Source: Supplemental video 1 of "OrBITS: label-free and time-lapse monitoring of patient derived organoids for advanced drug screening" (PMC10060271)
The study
The authors develop OrBITS, software that uses a convolutional neural network to find and follow patient-derived organoids in brightfield images, and compare it with standard dye- and ATP-based assays.

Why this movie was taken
It belongs to the comparison of brightfield detection with Hoechst nuclear staining. It shows one whole well of a 384-well plate seeded with 1000 3-day-old NSCLC_013T organoids (human, from lung adenocarcinoma resection tissue; classed by the authors as non-malignant). No drug treatment is stated. Top left: brightfield. Top middle: fluorescence, blue = Hoechst (nuclei), green = Cytotox Green (dead cells). Bottom left: multi-coloured mask of organoids identified from brightfield. Bottom middle: tracks of organoid movement. Right: plots of counts, area, and green and blue mean intensity and area; their x axis has no unit. Images 4 h apart, 4x objective; no scale bar. The legend says 3-day-old organoids, but the text also cites this video when discussing wells seeded with single cells.

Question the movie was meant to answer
How do the number, size, position and staining of the organoids change over time, and does the brightfield mask follow them?

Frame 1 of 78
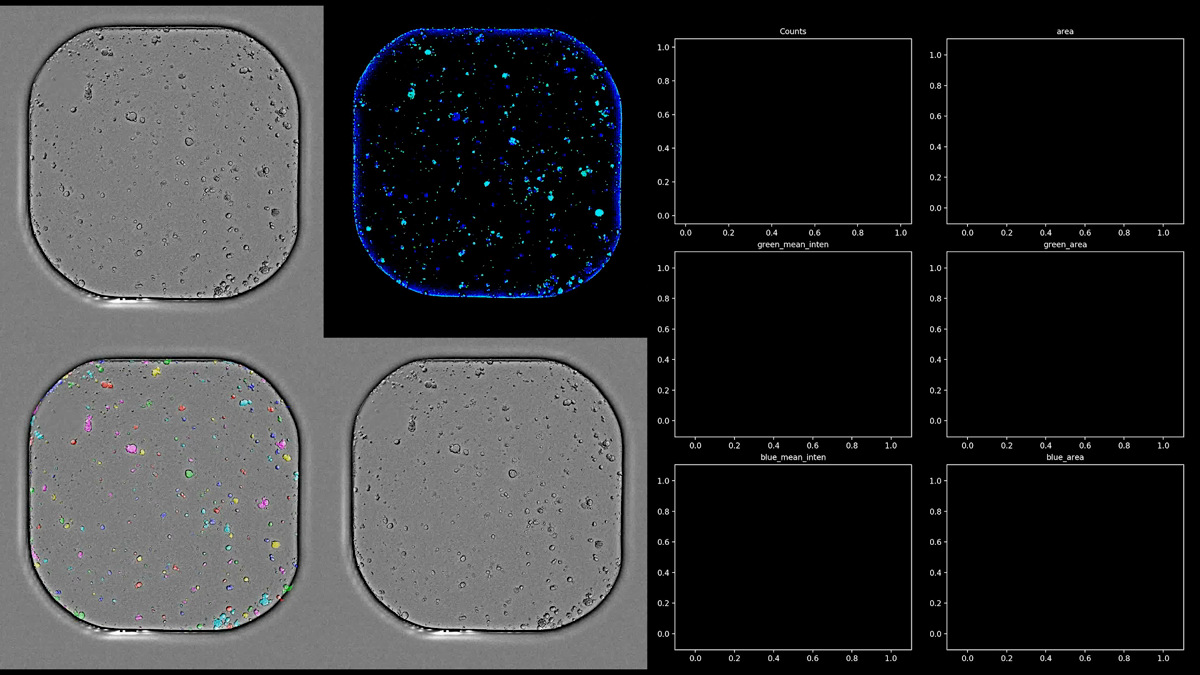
The well holds epithelial organoids grown from the resection tissue of a lung adenocarcinoma patient, a line the authors class as non-malignant. They are probably normal airway epithelium, which often overgrows cultures from resected lung tumours (PMC8616085), but nothing here marks cell type. In such cultures, epithelial cells divide, adhere to one another and polarise, building compact balls or hollow cysts; cells that fail to establish themselves die and remain as debris. Hoechst binds DNA and so marks nuclei, living or dead, while Cytotox Green reaches DNA only once the plasma membrane has lost its integrity. Together they ask which structures grow and which die, and whether a brightfield mask can follow them without dyes.

At the start the population is sparse and uneven: most bodies are tiny, probably small clusters or fragments, and only a few are larger and rounded, with clumps gathered near one corner. This fits the stated 3-day-old organoids better than single cells; the study's companion well seeded with single cells of another line starts almost bare. Death is already present, since many Hoechst-positive bodies also carry Cytotox Green, whereas others show Hoechst alone and are probably intact. Some of this death may come from dissociation and plating. The mask already marks many bodies, including clumps it may not separate; the Hoechst-channel rim follows the well wall and is probably not cells. The plots are still empty, so no trend can be read.

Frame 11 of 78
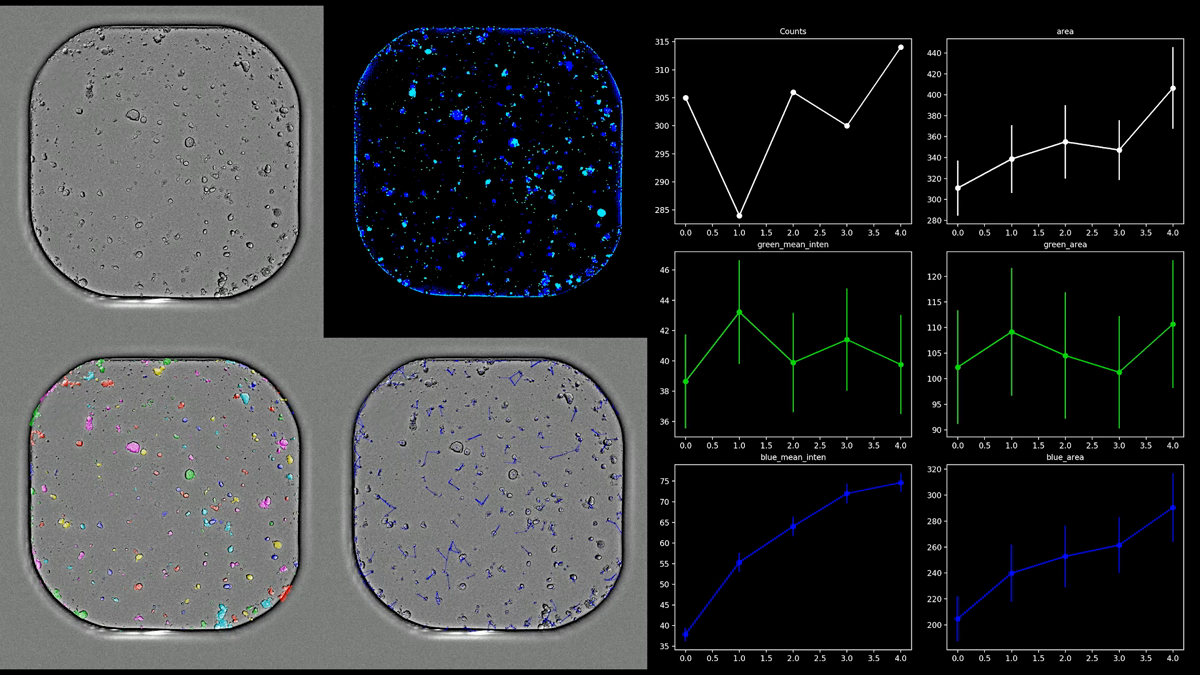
The surviving epithelial structures appear to be enlarging without a new wave of death. Mean brightfield area rises from about 310 to 405 over five plotted points, roughly 16 h if each is one image, and the largest rounded organoid swells slightly in place. Division, cell spreading or fluid entering a lumen could each contribute, as could merging of close neighbours in the mask. Counts only waver between about 284 and 314, so they probably reflect detection differences more than births or losses.

Cytotox Green intensity and area stay within their error bars, suggesting that much of the death predates this interval. Hoechst intensity nearly doubles, fastest at first and then slowing, which fits dye gradually entering intact cells and binding DNA better than DNA doubling this quickly. Rising Hoechst area therefore probably mixes growth with better staining. Most bodies hold their positions, so the longer, angular tracks may be linking errors between neighbours rather than migration.

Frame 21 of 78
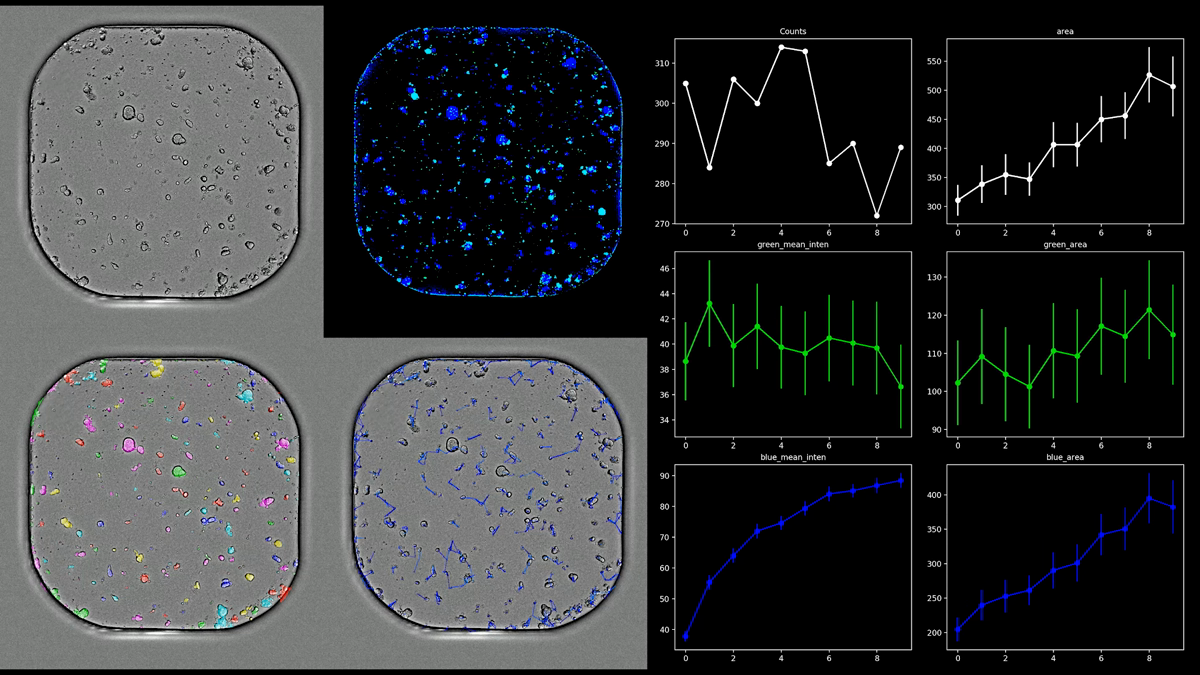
The epithelial structures keep growing, while the dead share of each shrinks. Over five more plotted points, about 20 h if each is one image, mean brightfield area rises from about 405 to 505, with both large rounded organoids a little bigger. Lower counts, roughly 314 to 289, could mean that neighbours touch and merge in the mask. But count times mean area still rises by about 15%, so merging alone does not explain it; division, lumen swelling or both probably contribute.

Hoechst intensity is levelling off near 88, as expected if staining approaches equilibrium, while Hoechst area rises by about 30%, now more closely tracking growth. Cytotox Green area per object stays between about 110 and 121, within its error bars, so live growth is diluting earlier death rather than killing continuing at scale.

The second large organoid moves sideways by about 4% of the well's width and carries its Cytotox-positive patch along. That patch is therefore probably dead cells held in or on the organoid. Most dead bodies elsewhere barely move, so general drift or settling of the well contents is unlikely; the organoid's own motility is more likely, though local traction or displacement by growth cannot be excluded.

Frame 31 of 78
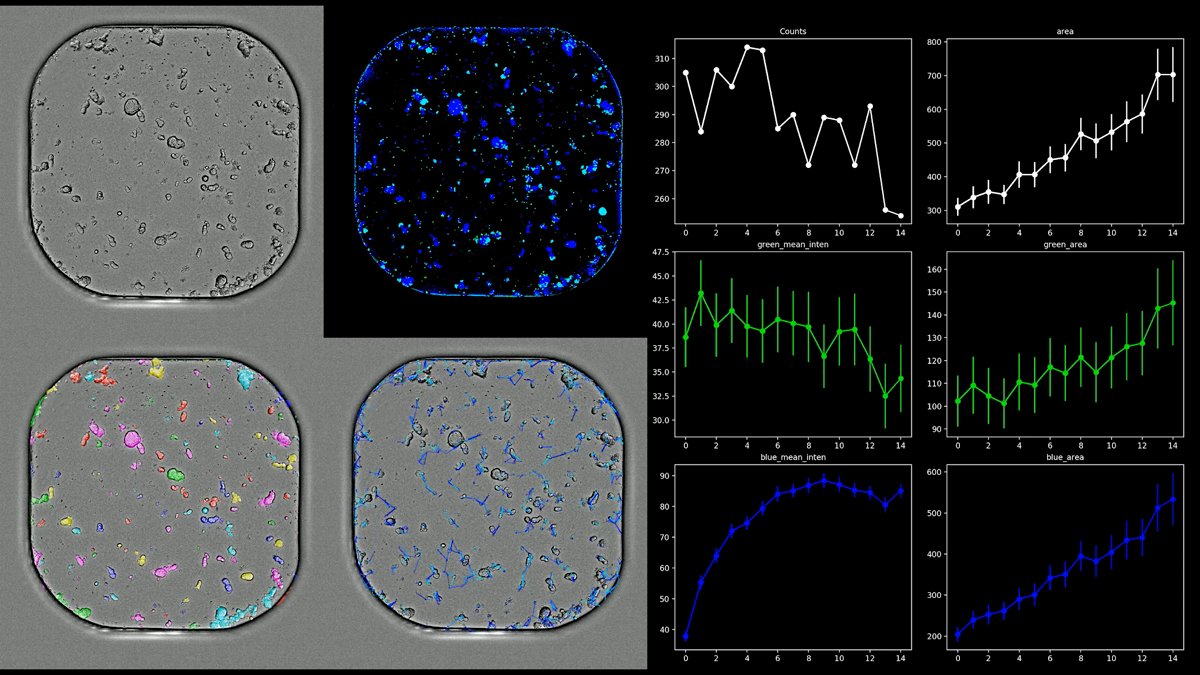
The epithelial structures are still gaining tissue, and neighbours are now coming into contact. Mean brightfield area climbs from about 505 to 703 over five points, roughly 20 h if each is one image, while counts fall from about 289 to 254. Their product still rises by about 22%, so growth continues. The abrupt step near the end is different: about 37 objects vanish and mean area jumps by 20%, yet the product gains only about 5%. Contact and merging in the mask probably explain most of it, perhaps with some small bodies missed.

The largest organoid now touches an elongated neighbour, and the second has become bilobed. Fusion, folding or partial lumen collapse could each produce that second shape.

Cytotox Green area per object rises with the step, but multiplied by count it stays flat there, arguing against a sudden death wave. Over the whole interval it gains about 11%, less than tissue area, so a little death may continue. Hoechst intensity has plateaued, dipping slightly, perhaps as new DNA shares limited dye or through bleaching.

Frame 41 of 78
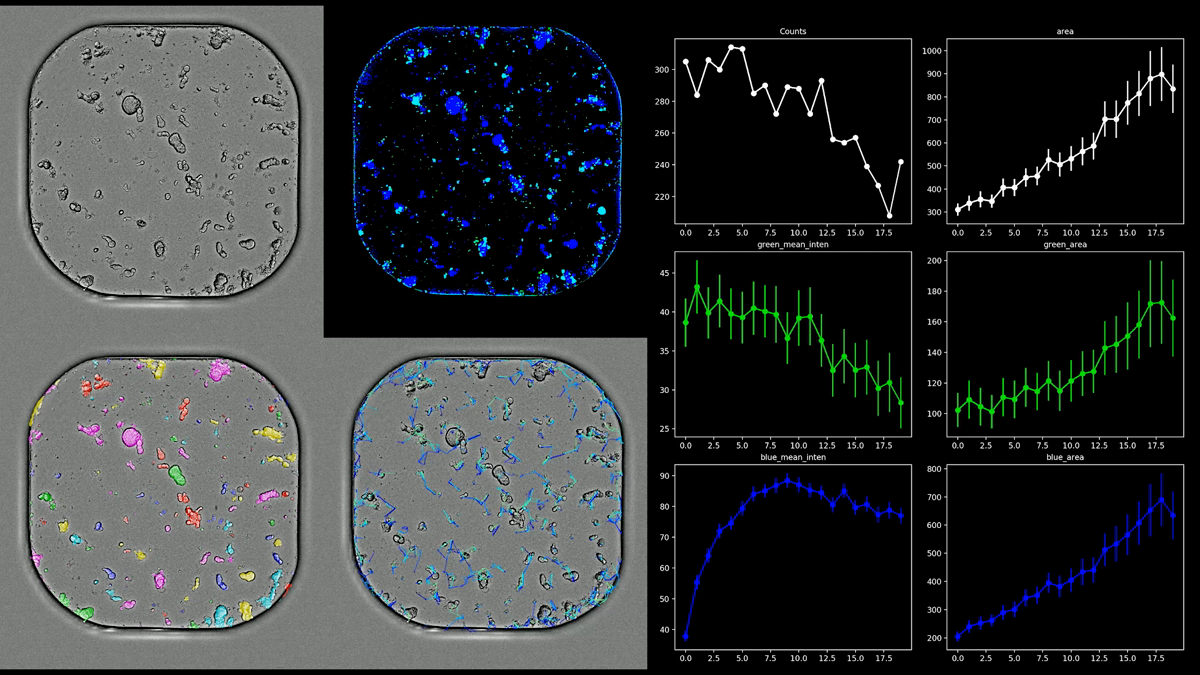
The epithelial structures are now gathering into compact groups, while the gain in total tissue area slows. The small rounded organoids beyond the bilobed one, previously separate neighbours, draw together into a clump the mask treats as one object, and the bilobed organoid lengthens toward it. Cadherin adhesion and actomyosin contraction could pull touching epithelia together; cell migration or shrinking of the matrix between them could bring them into contact. Whether they share a continuous epithelium cannot be seen at this magnification.

Mean brightfield area rises from about 703 to 898, then slips to 832, while counts fall from 254 to 208 and rebound to 242. Their product gains about 12%, almost all in the first step, so later size increases mostly reflect grouping or missed small bodies, and the rebound probably re-splitting or re-detection. Tissue overlapping or thickening in depth could hide further growth.

Cytotox Green area times count rises only about 6% and its mean intensity falls, again arguing against widespread new death. Hoechst intensity drifts down about 9%, consistent with dye sharing or bleaching.

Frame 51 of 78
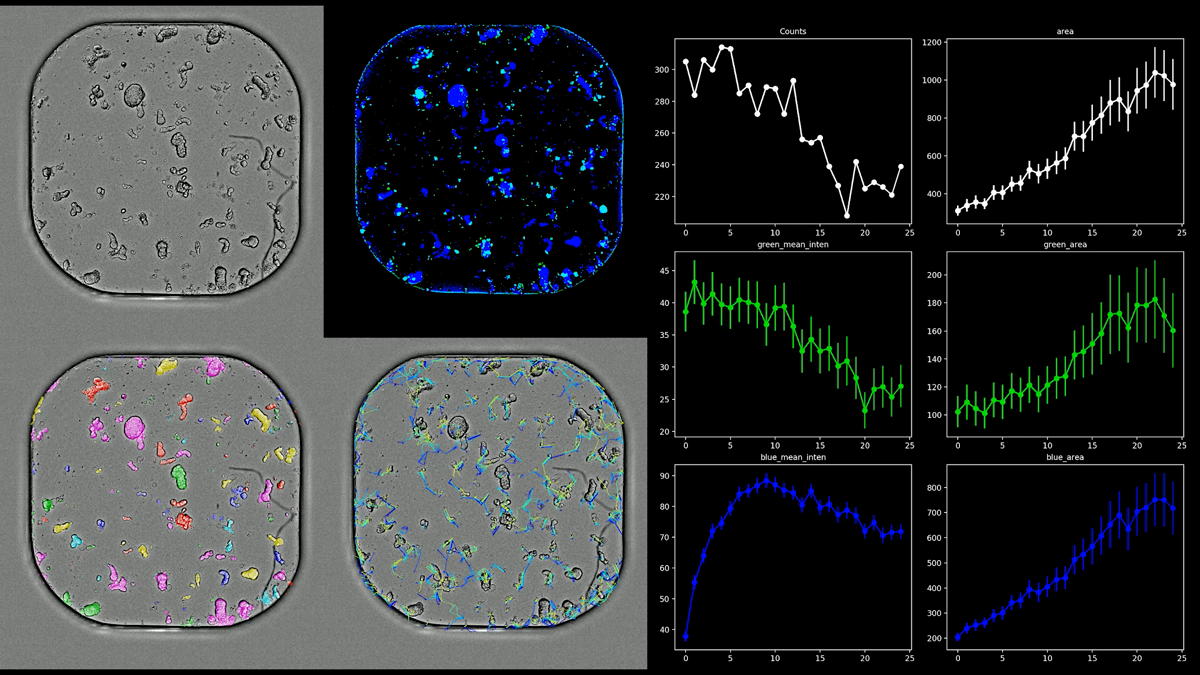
The epithelial structures resume gaining area, then level off, while a clustered group becomes more compact. Count times mean area rises about 16% over the first three plotted points, roughly 12 h if each is one image, then holds within its scatter. The earlier slowdown was therefore a pause. The recent plateau could mean slower division, or tissue packing and stacking in depth that a projected area misses.

The clump beyond the bilobed organoid draws in its projecting lobes and tightens, as cell adhesion and actomyosin contraction, which minimise exposed surface, would predict. The bilobed organoid does not round up: it stays two-lobed and lengthens slightly, still pointing toward the clump. The largest organoid keeps growing, with its elongated neighbour still projecting from it like a tail; true fusion remains unproven.

Cytotox Green area times count stays flat and its intensity shows no lasting rise, so tissue grows without widespread new death.

Curved lines abruptly appear near one wall, absent from Hoechst and largely ignored by the mask. Organoids they cross are not displaced when they appear, so the lines are most likely a fibre on the plate or in the well rather than tissue or a tearing matrix.

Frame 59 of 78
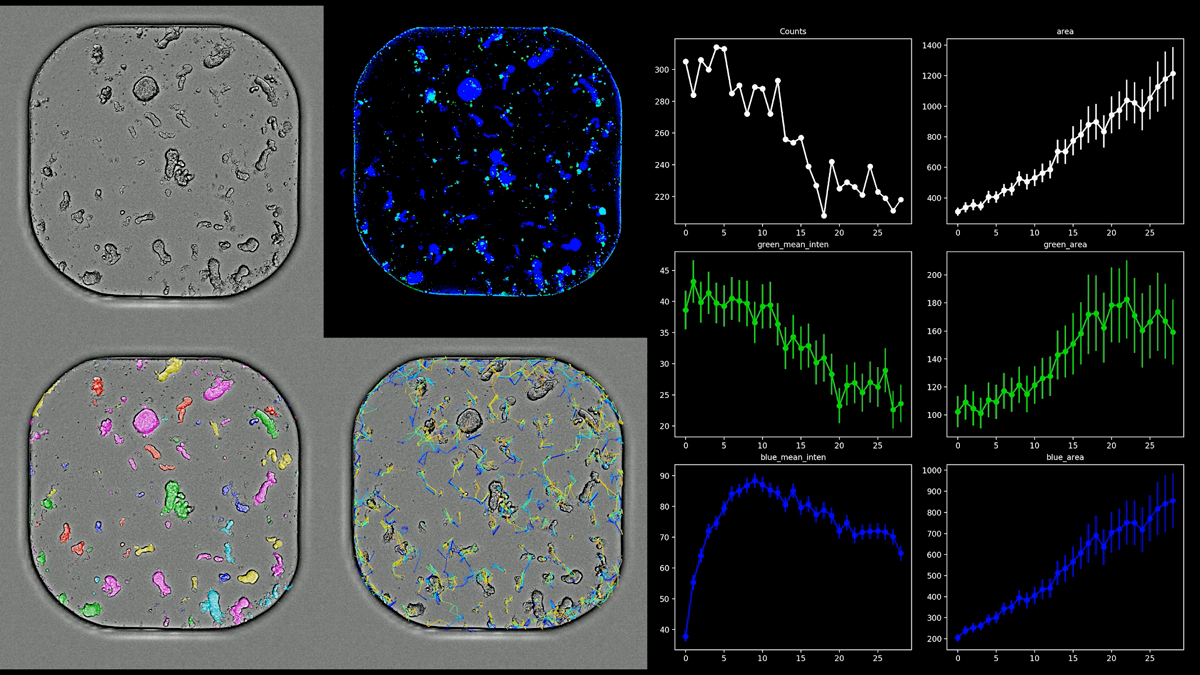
The epithelial structures resume growing while several organoids travel and join into larger assemblies. Mean area climbs from about 975 to 1,215 as counts fall from 239 to 218. Their product gains about 13%, so merging in the mask cannot explain it all. The largest organoid expands and stays round, as expected from division around a lumen, fluid entry, or both, while its tail-like neighbour disappears against or beneath it. It also moves by about 6% of the well's width.

The bilobed organoid and the clump beyond it approach over about 12 h, touch and finally share one mask label. Their Hoechst-positive lobes remain distinguishable, so adhesion is clearer than epithelial fusion. A large group also leaves the wall and moves inward, shedding small bodies behind it. Bodies mainly labelled as live move farther per step than most dead ones, so active motility is a better guess than drift of the whole matrix. In chick intestinal cultures, organoids likewise migrate, rotate and fuse on collision (PMC6514079).

The curved lines keep one shape and place, then vanish without any shift of the organoids they crossed, as a loose fibre would.

Cytotox Green area times count does not rise, arguing against widespread new death. Hoechst intensity holds, then drops at the last point, while its total area rises about 8%; dye sharing, bleaching or a focus change could lower it without nuclear loss.

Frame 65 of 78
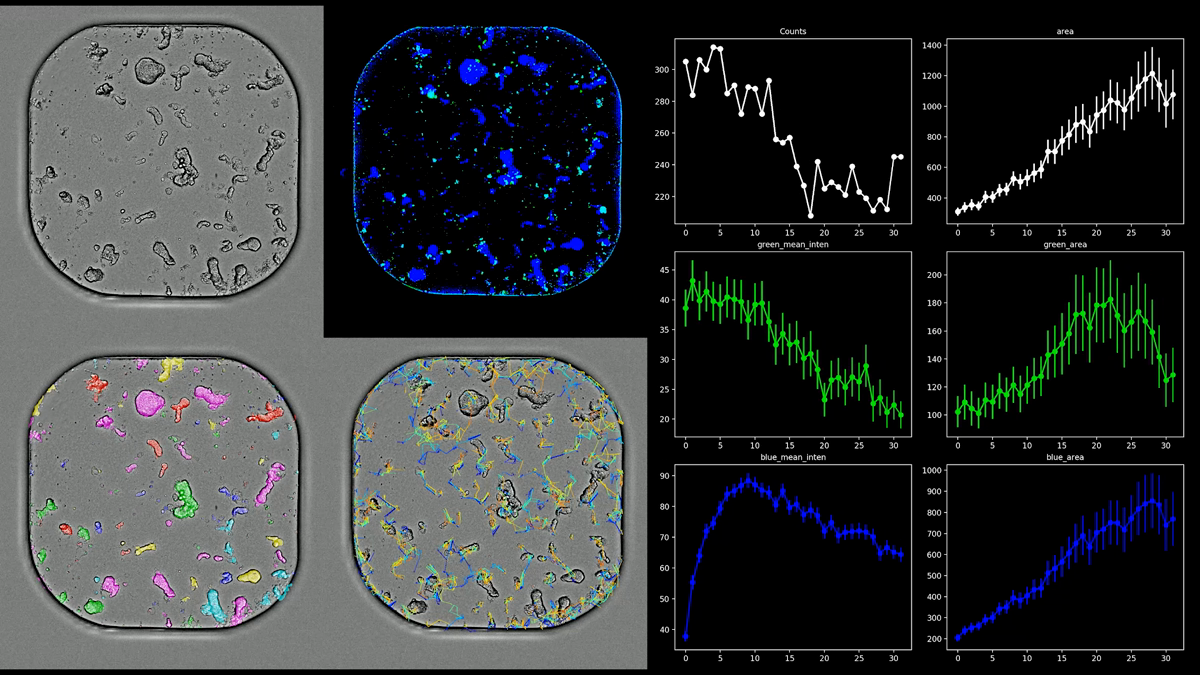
The largest organoid migrates toward the nearest wall while the total area covered by tissue stalls. It moves steadily by about 7% of the well's width over the three image steps, about 12 h, and overtakes small bodies that hardly move, so it is not simply carried by general drift. Cell traction on its surface would explain this; buoyancy or a local pull cannot be excluded. It also becomes lopsided and bulges on one side. Uneven growth, partial lumen collapse or incorporation of its earlier neighbour could each explain the bulge.

Count times mean area dips about 8%, then returns to its starting value. Mean area falls from about 1,215 to 1,015 before recovering to 1,075, but counts jump from 212 to 245 in one step, so much of that fall probably reflects small bodies being re-detected or groups re-split, not organoids shrinking.

The joined bilobed organoid and clump stay together without packing measurably tighter, so their contact is persistent, as expected if cell adhesion holds them.

Cytotox Green area times count falls about 9%, arguing against widespread death as the cause of the stall; bleaching or dispersing dead material could lower it. Hoechst intensity stays near 65, so its earlier drop was a lasting step, while total Hoechst area is nearly unchanged, giving no sign of large nuclear loss.

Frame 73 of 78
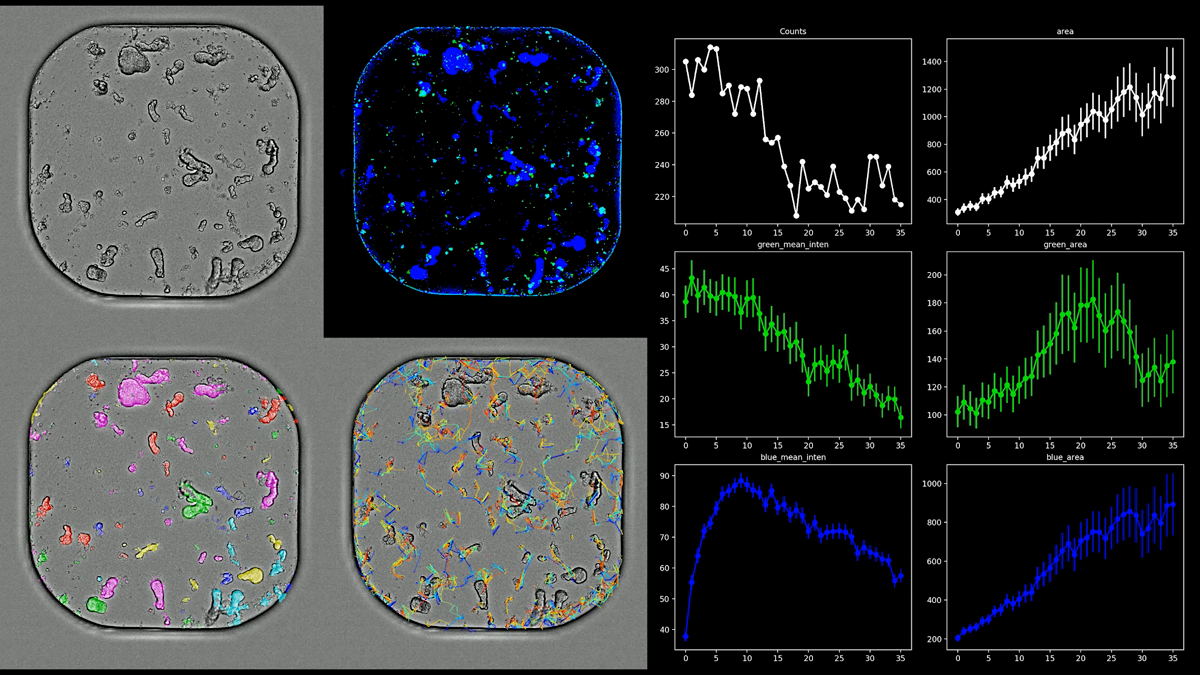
The epithelial assemblies add little net area but keep remodelling and moving. The central assembly opens step by step, over about three images or 12 h, from a compact mass into a V and then splayed, elongated lobes that still meet at a common centre. Cytotox-positive spots close beside it stay in place meanwhile, so wholesale slippage of the matrix is unlikely. Elongating and pivoting of its own lobes, rotation exposing stacked lobes, or loss of contractile tension could each explain the opening.

The largest organoid continues toward the wall, still bulging on one side, and reaches an elongated wall-side neighbour with which it now shares a mask label, so some of its apparent size is grouping. Two rod-like organoids at the opposite wall swing together into a V and then apart, linked by thinner tissue. Part of one rod is left outside the mask although Hoechst shows it, so overlapping or out-of-focus tissue is being missed.

Mean area rises from about 1,075 to 1,285 as counts fall from 245 to 215; their product gains only about 5%. Cytotox Green area times count slips about 5%, giving no sign of widespread death. Hoechst intensity steps down to about 57 while its total area holds, favouring dye or optical effects over nuclear loss.

